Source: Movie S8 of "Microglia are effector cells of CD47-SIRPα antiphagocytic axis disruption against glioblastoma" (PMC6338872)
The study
The authors graft human T387 glioblastoma cells into the brains of immunodeficient mice (NSG-Ccr2 RFP/wt-Cx3cr1 GFP/wt) and test how microglia and macrophages respond to an antibody against CD47, a surface protein on tumor cells.

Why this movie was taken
It is a filament-tracking reconstruction (Imaris) of microglial processes in an anti-CD47-treated mouse; a companion movie shows an untreated mouse. The identification rests on file number; the frames do not print the treatment. Intravital two-photon imaging through a cranial window: green, GFP microglia; blue, EBFP2 tumor cells; red in the raw channels, RFP macrophages. One panel: a central square carries the computer-drawn overlay (green filaments, cyan spheres, short multicolored lines), with fluorescence around it. The color bar is labeled Time; the sphere meaning is not stated. Scale bar 50 µm. The printed clock, partly cut off, runs from 0:00:00 to 0:02:59 over 180 frames; it may be a software default, as the true frame interval is not stated.

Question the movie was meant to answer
What are the shape and movement of microglial processes in the tumor under this treatment?

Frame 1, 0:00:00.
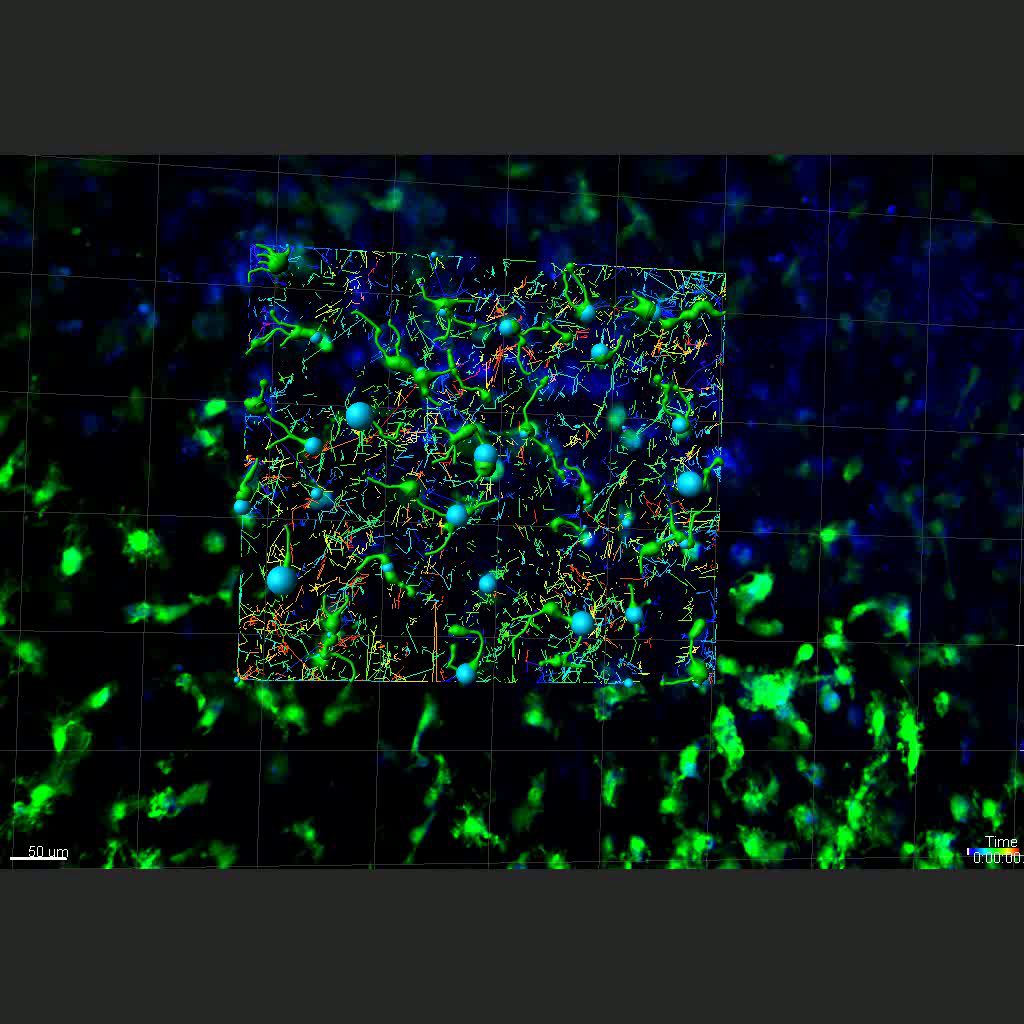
Microglia, the brain's resident phagocytes, are meeting grafted human glioblastoma here. In healthy brain they hold fairly fixed territories and survey them by extending and retracting fine, actin-driven processes. Tumor CD47 normally engages SIRPα on phagocytes, whose SHP-1/SHP-2 signaling restrains engulfment. Anti-CD47 should lift that brake, and because NSG mice lack T, B and NK cells, the response falls largely to microglia and recruited macrophages. The movie asks what shape and movement microglial processes take under this treatment.

At the start, Cx3cr1-GFP microglia crowd the side poor in EBFP2 tumor cells and thin out, dimmer, in the tumor-rich tissue; depth may contribute to the dimming. Many have thick, bright bodies with short, ragged processes, and one near the tumor-rich tissue is curved like a cup, suggesting reactive rather than resting cells. The traced cells carry only a few bent processes, some tens of micrometers long, though tracing probably misses the finest branches. Some GFP bodies overlap EBFP2 signal, which could be contact, uptake or cells stacked in depth. The short time-coded lines already span most of the color scale, so they probably summarize movement across the recording. One frame cannot show motility, engulfment or a drug effect.

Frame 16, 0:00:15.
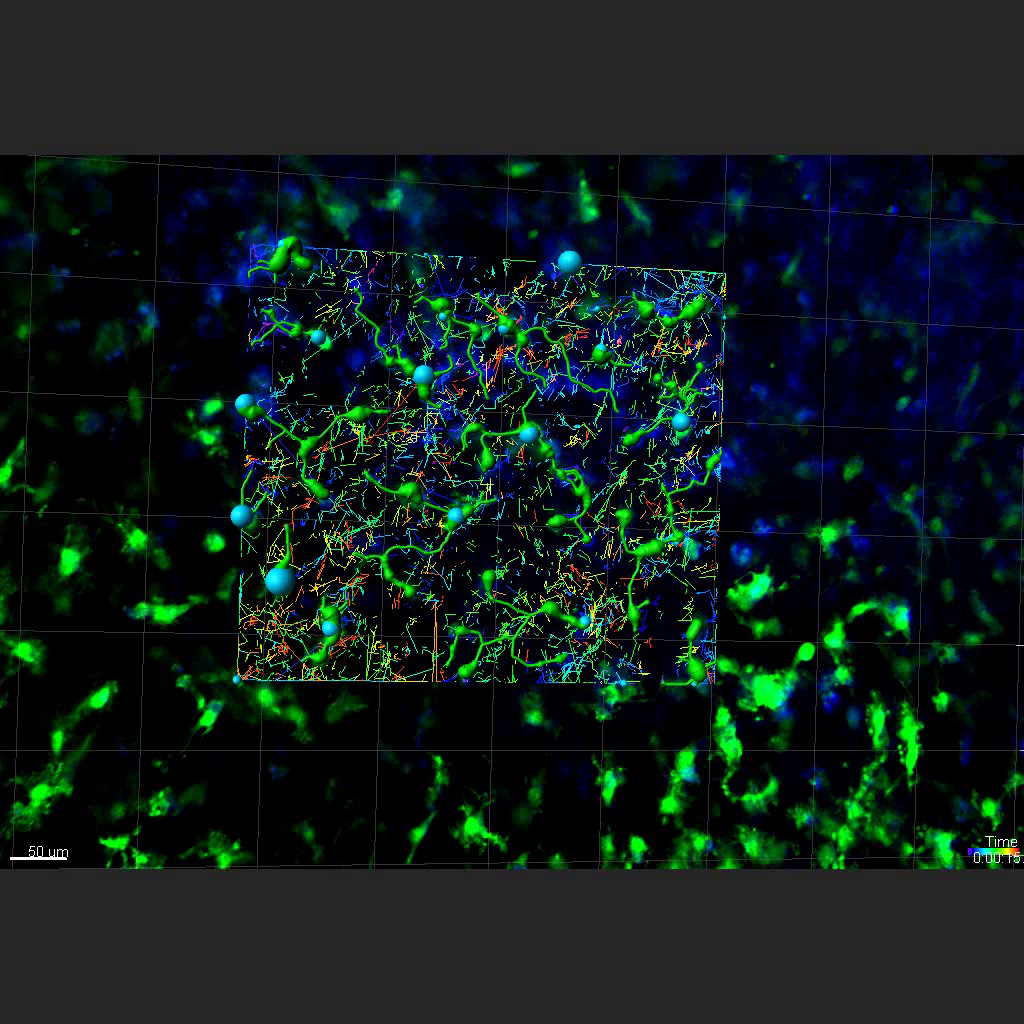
Microglia hold their positions, and most of the apparent change in their processes probably comes from a small change in depth. Bodies move together by no more than about 1 µm, yet cells far apart alter over the same interval. On the tumor-poor side, a star-shaped cell dims and loses much of its spiky outline, a crescent-shaped cell appears at the edge of the imaged field, and an elongated cell below the traced region fades away. Another curved cell becomes clearer by the dense cluster beside the tumor. Actin assembly and disassembly could reshape single processes, but would not hide and reveal whole bodies at such distances together. Curved shapes could be phagocytic cups, but none is seen closing on an EBFP2 cell.

The traced processes now form longer, branched paths joining neighboring bodies, but these links and the spheres switch abruptly, so they probably reflect retracing rather than growth or cell fusion. The nearly unchanged time-coded lines support reading them as a whole-recording summary. No engulfment is resolved.

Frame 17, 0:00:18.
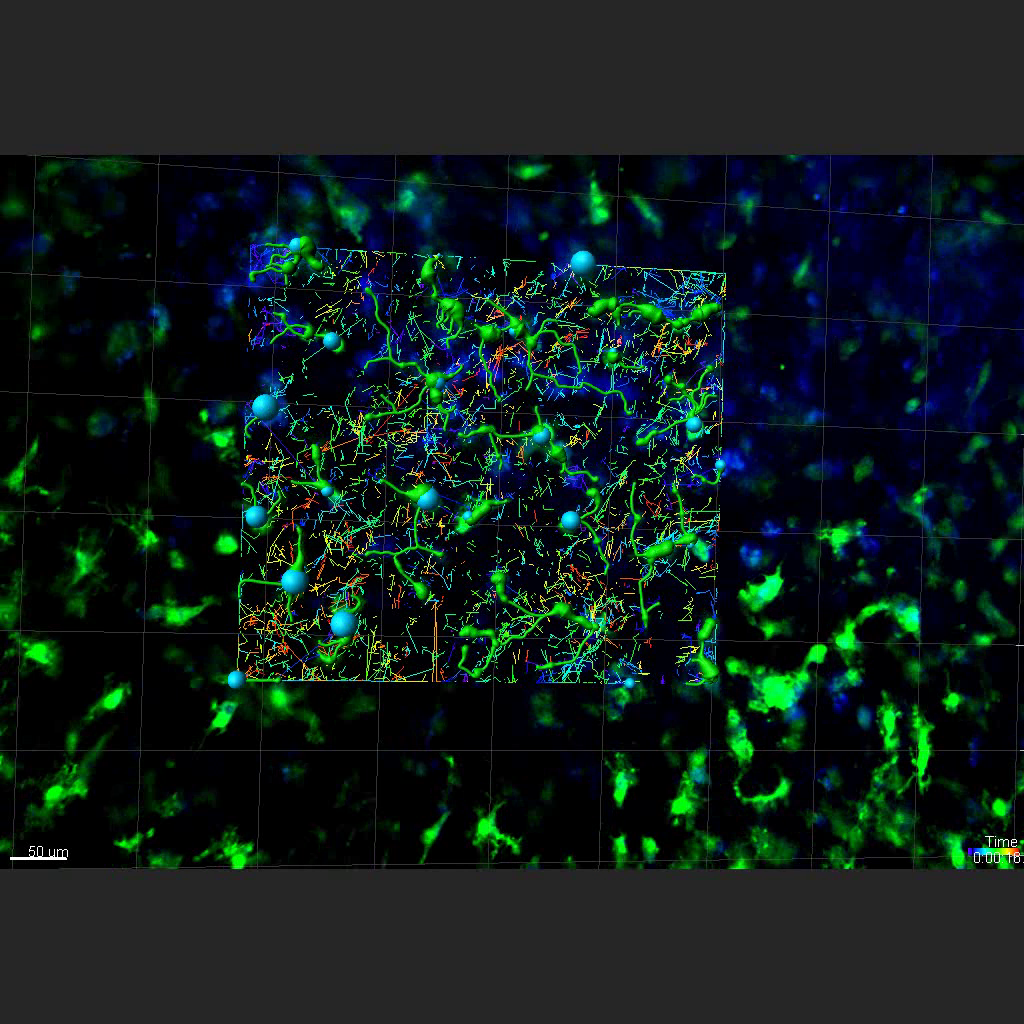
Microglia mostly hold their places in the tissue. Nearly every body, along with the EBFP2 tumor cells, shifts the same way by about 10 µm in one clock step, which means the brain moved under the window and the cells did not migrate. Remodeling could show only as change beyond that shared shift, and little is left. Beside the tumor, a microglial cell with a dark hollow shows a sharper pointed tip and a thinner rim. Local actin turnover could do this, but it coincides with the tissue jump, so a slight change in depth is likelier. The crescent-shaped cell below it persists and looks more continuous, but its hollow holds no clear EBFP2, so it is not a demonstrated phagocytic cup. The large cluster and the arched cell keep their shapes, and their EBFP2 contacts show no evident uptake.

On the tumor-poor side, one compact cell now shows radiating processes while a spiky neighbor dims, again as a change in focus would do. Traced links break and rejoin again, consistent with retracing.

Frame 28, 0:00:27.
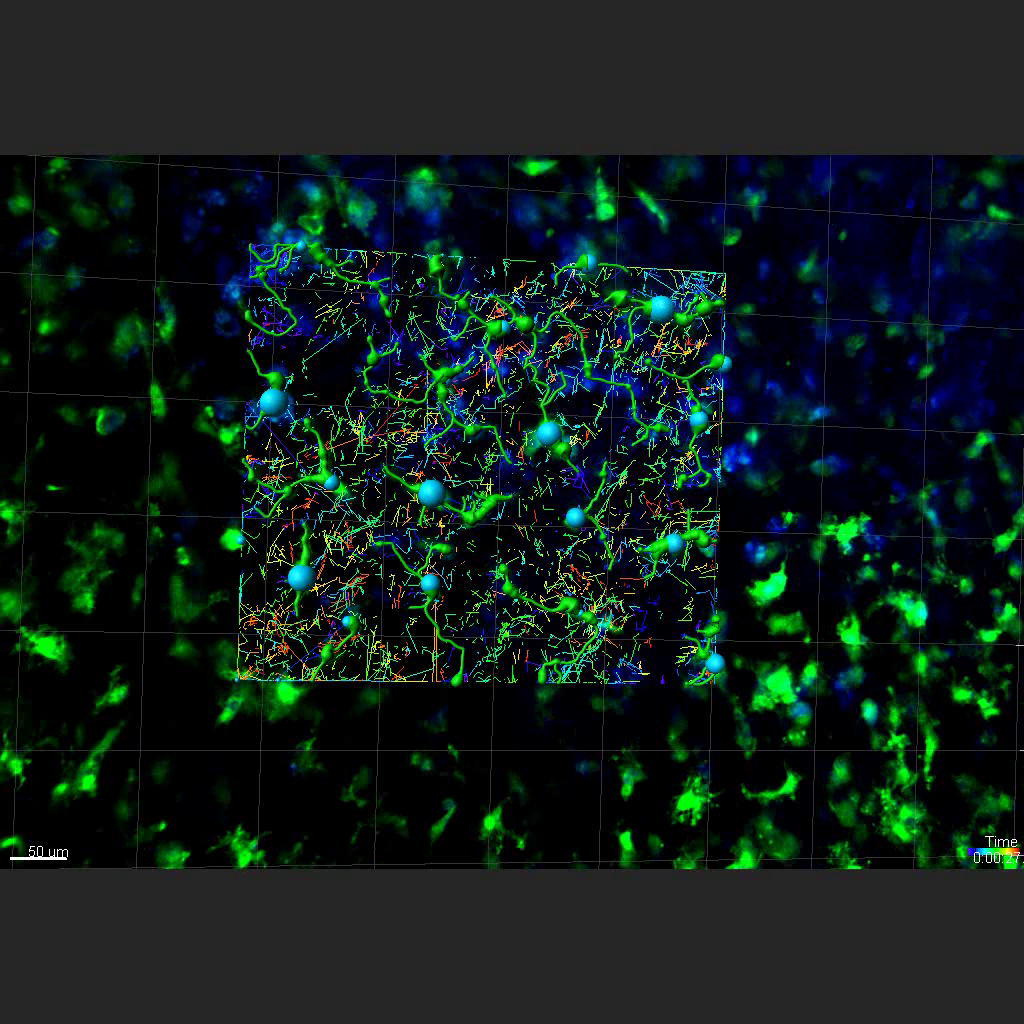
Microglia beside the tumor keep their positions while the links between them fade, probably because the imaged plane is leaving them. The rounded GFP body linking the large cluster to the arched cell dims first. Then the arm of the arch dims along its length until only a faint trace joins its two ends, one still overlapping EBFP2. A retracting process should shorten from its tip, so this fits loss of focus better than actin disassembly; the arch could also be several cells overlapping in depth. The elongated cell below the cluster and the star-shaped cell on the tumor-poor side dim or blur over the same interval, while some ring-like EBFP2 cells sharpen.

The compact cell next to the crescent becomes ragged and many-pointed while its neighbor stays sharp. That could be real remodeling, but a new section through the same cell would look alike. The crescent persists but flattens and opens, which argues against a closing phagocytic cup. A small spot with both GFP and EBFP2 signal brightens beside the cluster; it could be tumor material inside a microglial cell or simple overlap, so uptake remains unproven.

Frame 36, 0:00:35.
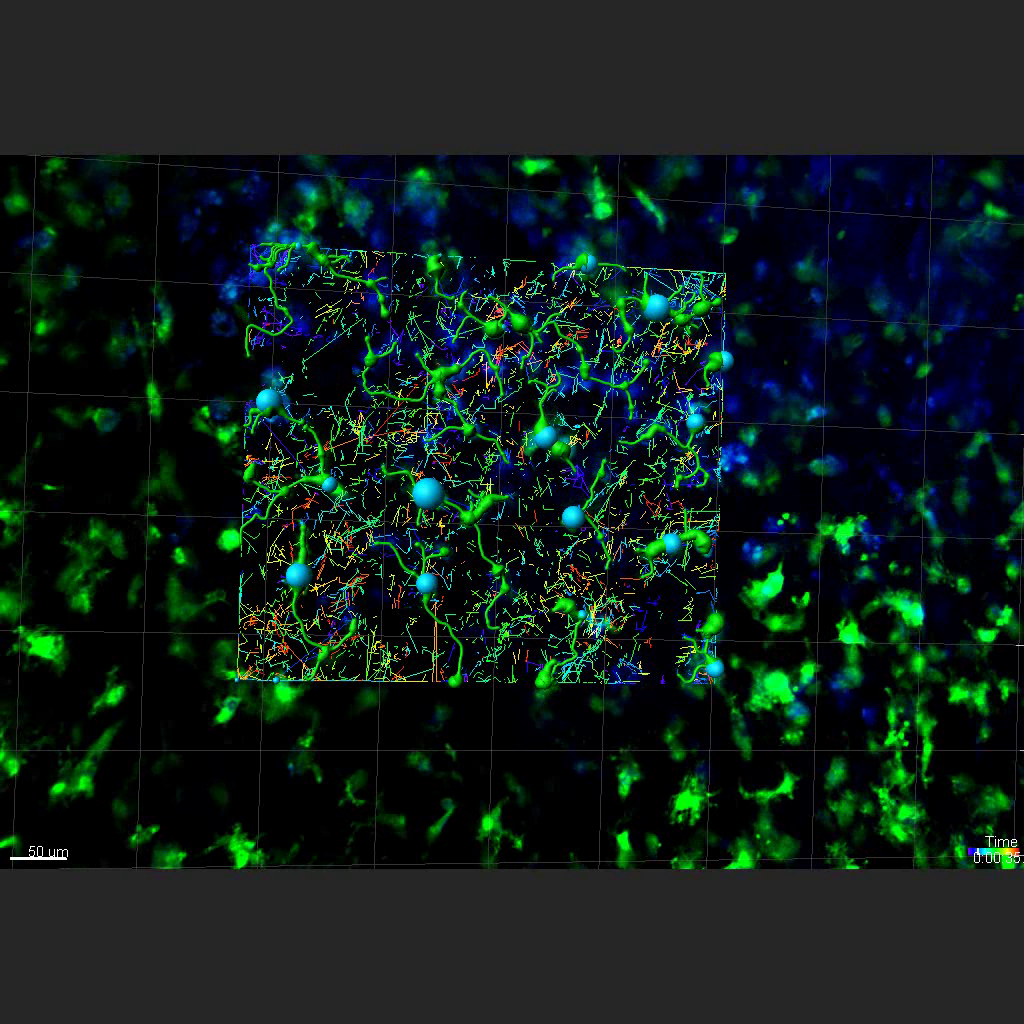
Microglia beside the tumor change their outlines while their bodies stay put, and the gradual return of one process suggests the imaged plane is moving back over cells already there. The arm of the arched cell brightens again over successive frames and curves smoothly around a dark hollow, with EBFP2 overlapping one end. Because a faint trace of the arm had remained and it comes up along its length, it was probably present throughout and was not regrown by actin. The hollow holds no clear tumor signal, so this is not a demonstrated phagocytic cup.

Below it, another microglial cell resolves into a knobbly, beaded process, and small GFP pieces appear beside the cell with the hollow. These could be process tips, shed fragments or parts of cells entering focus. The GFP/EBFP2 spot near the cluster loses most of its GFP, leaving faint EBFP2, which weakens the case for uptake there.

The ragged cell, the crescent and the tumor-poor side change little. Traced links appear and vanish again, as in earlier retracing.

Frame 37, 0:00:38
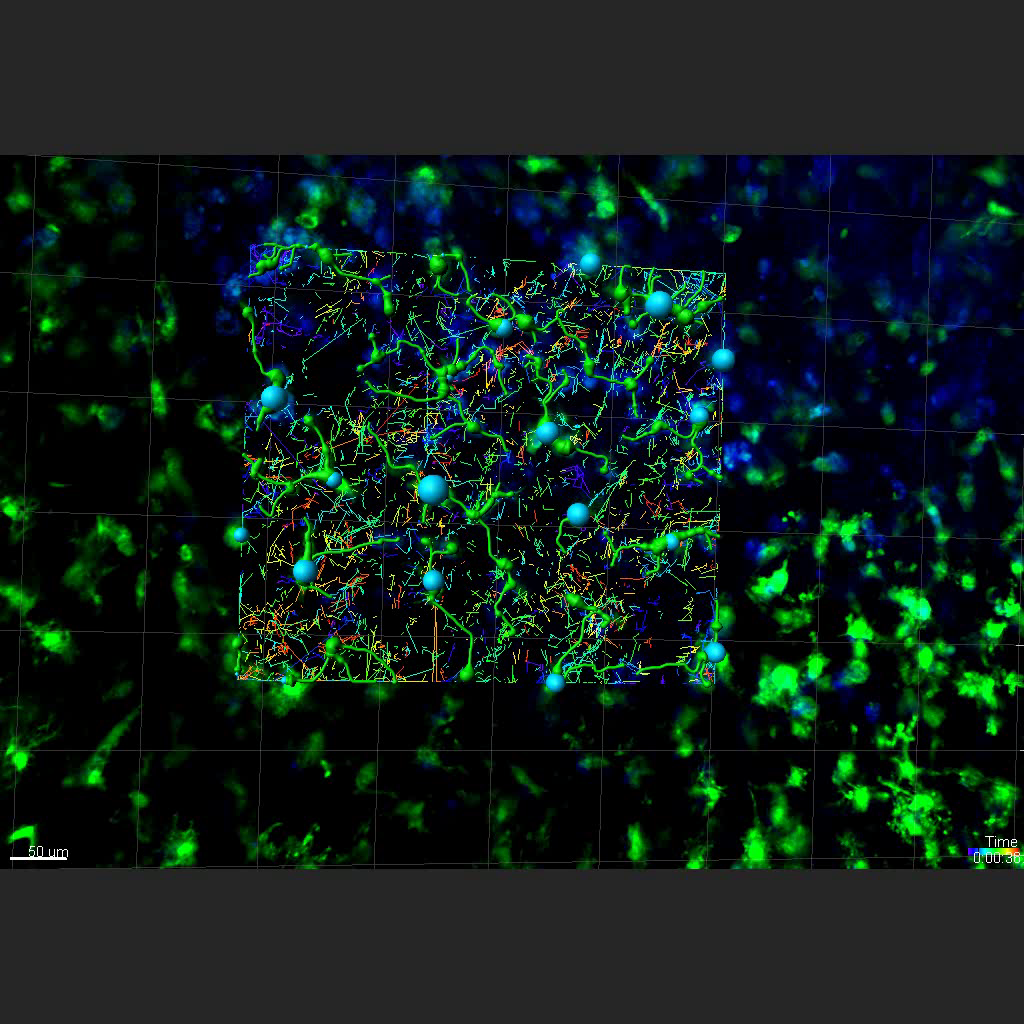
Microglia probably did not rearrange on the scale these frames suggest; the imaged plane has more likely moved to a different depth, catching other parts of the network. On the tumor-poor side the crescent cell and the elongated cell below the tracing disappear, the ragged cell is replaced by a dimmer, spidery profile, and new bodies appear, including some far away on the opposite side. Microglia would be unlikely to retract and emerge together across such distances in one clock step.

The cluster beside the tumor and its EBFP2 neighbor persist after a shared shift of roughly 8 µm, giving no sign of migration or uptake. The arched cell loses its long arm again, leaving a compact body with fuzzy edges and EBFP2 overlap. An arm that fades, returns and vanishes with the imaged plane is better explained by focus than by growth and retraction.

A large, densely branched microglial cell below the beaded process is now sharp, showing that some cells here keep elaborate arbors.

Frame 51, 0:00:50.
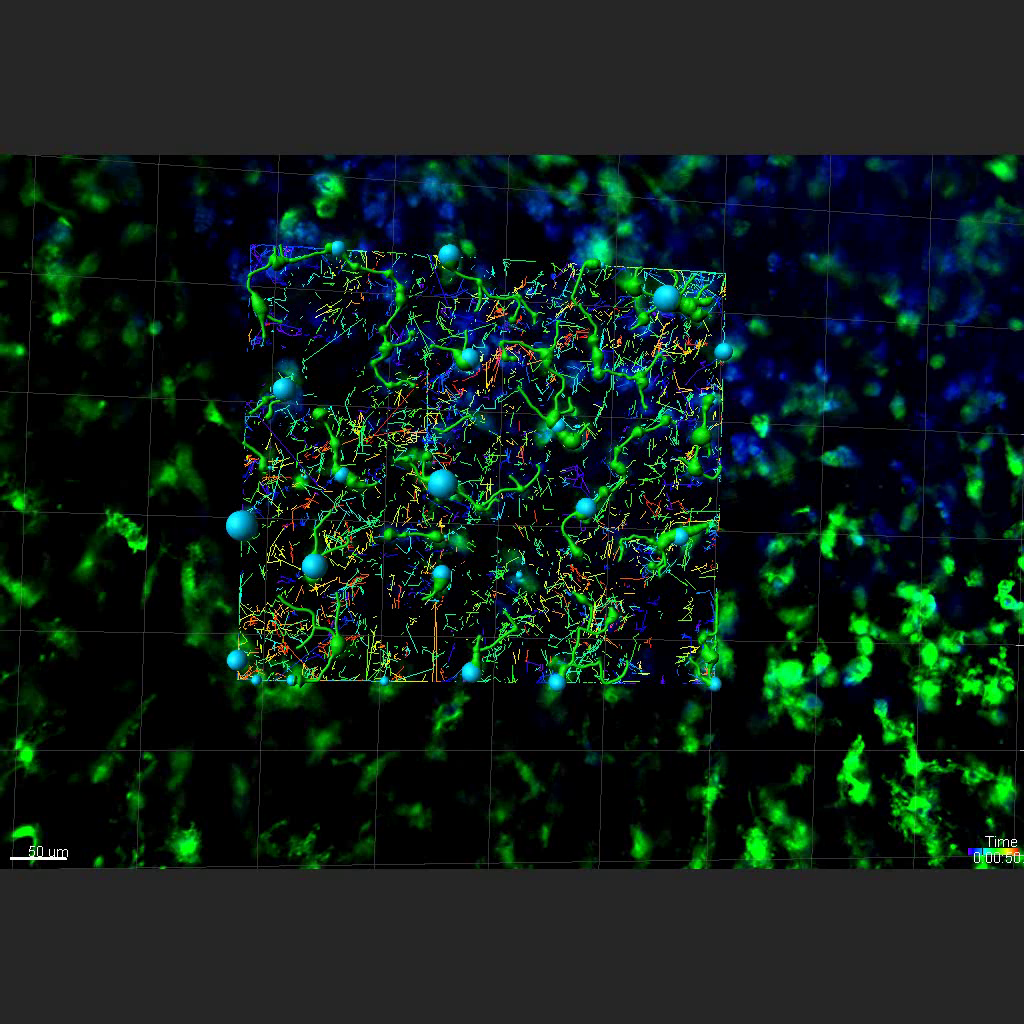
The densely branched microglial cell beside the tumor may be reaching toward tumor material, but a slow change in depth explains the view about as well. Its bushy arbor stays in place while the beaded, forked process above it simplifies into one arm. Over successive frames the arm's visible tip comes about 20 to 25 µm closer to a small EBFP2-positive spot, overlaps it, and then holds. Actin assembly could extend such a process, perhaps along a chemical cue. A tilted process entering the imaged plane would also seem to lengthen step by step. Because the beaded process now runs into the branched cell, the two probably belong together.

Other cells change over the same frames: a neighbor brightens into a tall, pointed shape, a looped microglial cell appears farther off, and the cell with the hollow dims. This favors focus. Tip overlap shows possible contact, not uptake.

The large cluster and its EBFP2 neighbors stay put, so the microglia show no collective migration and no resolved engulfment. The traced links again switch without matching growth.

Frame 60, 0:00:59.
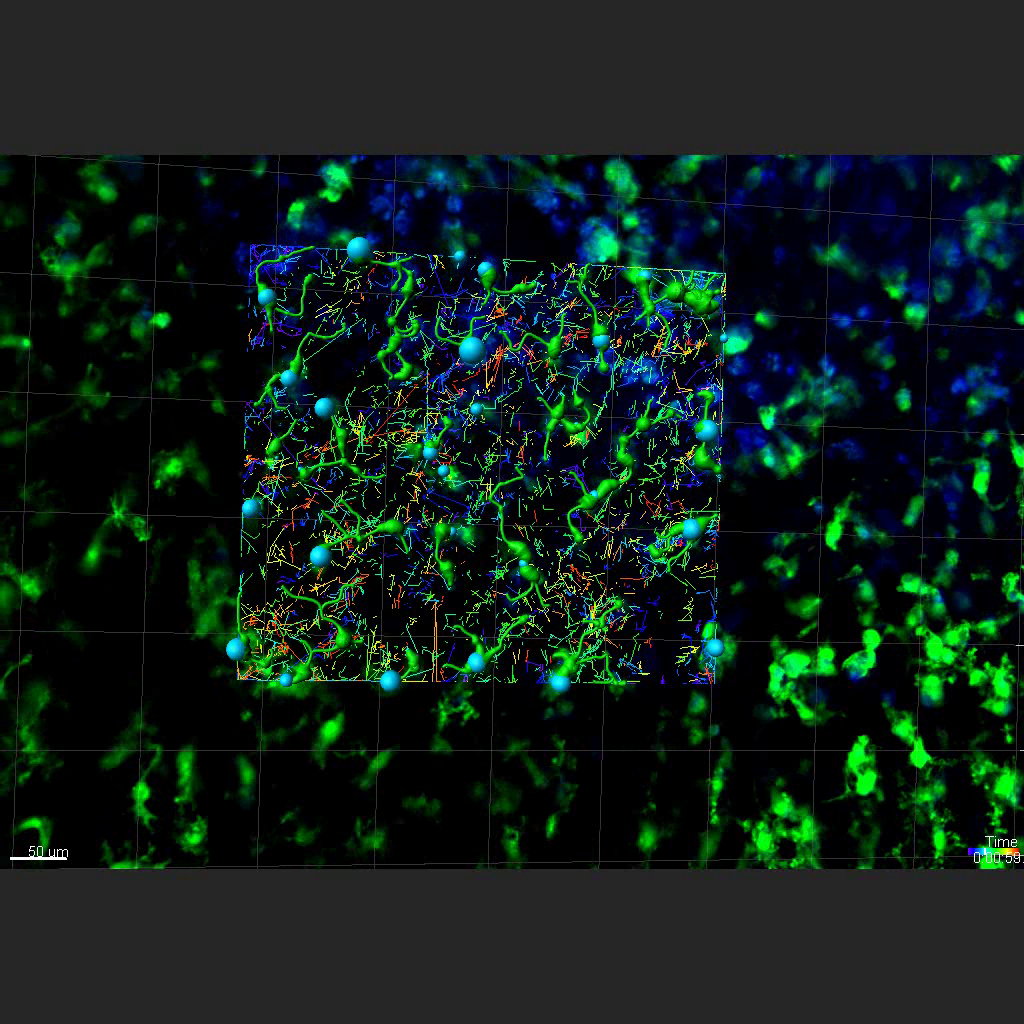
A microglial cell at the tumor border keeps touching or overlying tumor material, and its outline around it now looks more like a cup. Between the large cluster and the tumor, an EBFP2-positive patch lies against the lower edge of a rounded GFP body and its curved arm from the start of the interval. Over successive frames the arm sharpens into a hood over the patch, whose far side stays open. If this is real, actin is probably pushing membrane around the target, as in a phagocytic cup, which anti-CD47 should favor. It is the best candidate so far, but no closure, internal movement or loss of EBFP2 is seen, so overlap in depth remains possible.

The branched cell keeps a shorter, thicker arm, but the EBFP2 spot at its tip is no longer distinct, and its bushy arbor becomes less complete. This weakens my earlier reading of a reach toward tumor material. Focus probably contributes: the large cluster opens into a hollow-centered outline while, far away on the tumor-poor side, a star-shaped cell and elongated profiles appear. Bodies along the tumor border otherwise share a shift of about 8 µm, giving no sign of collective migration.

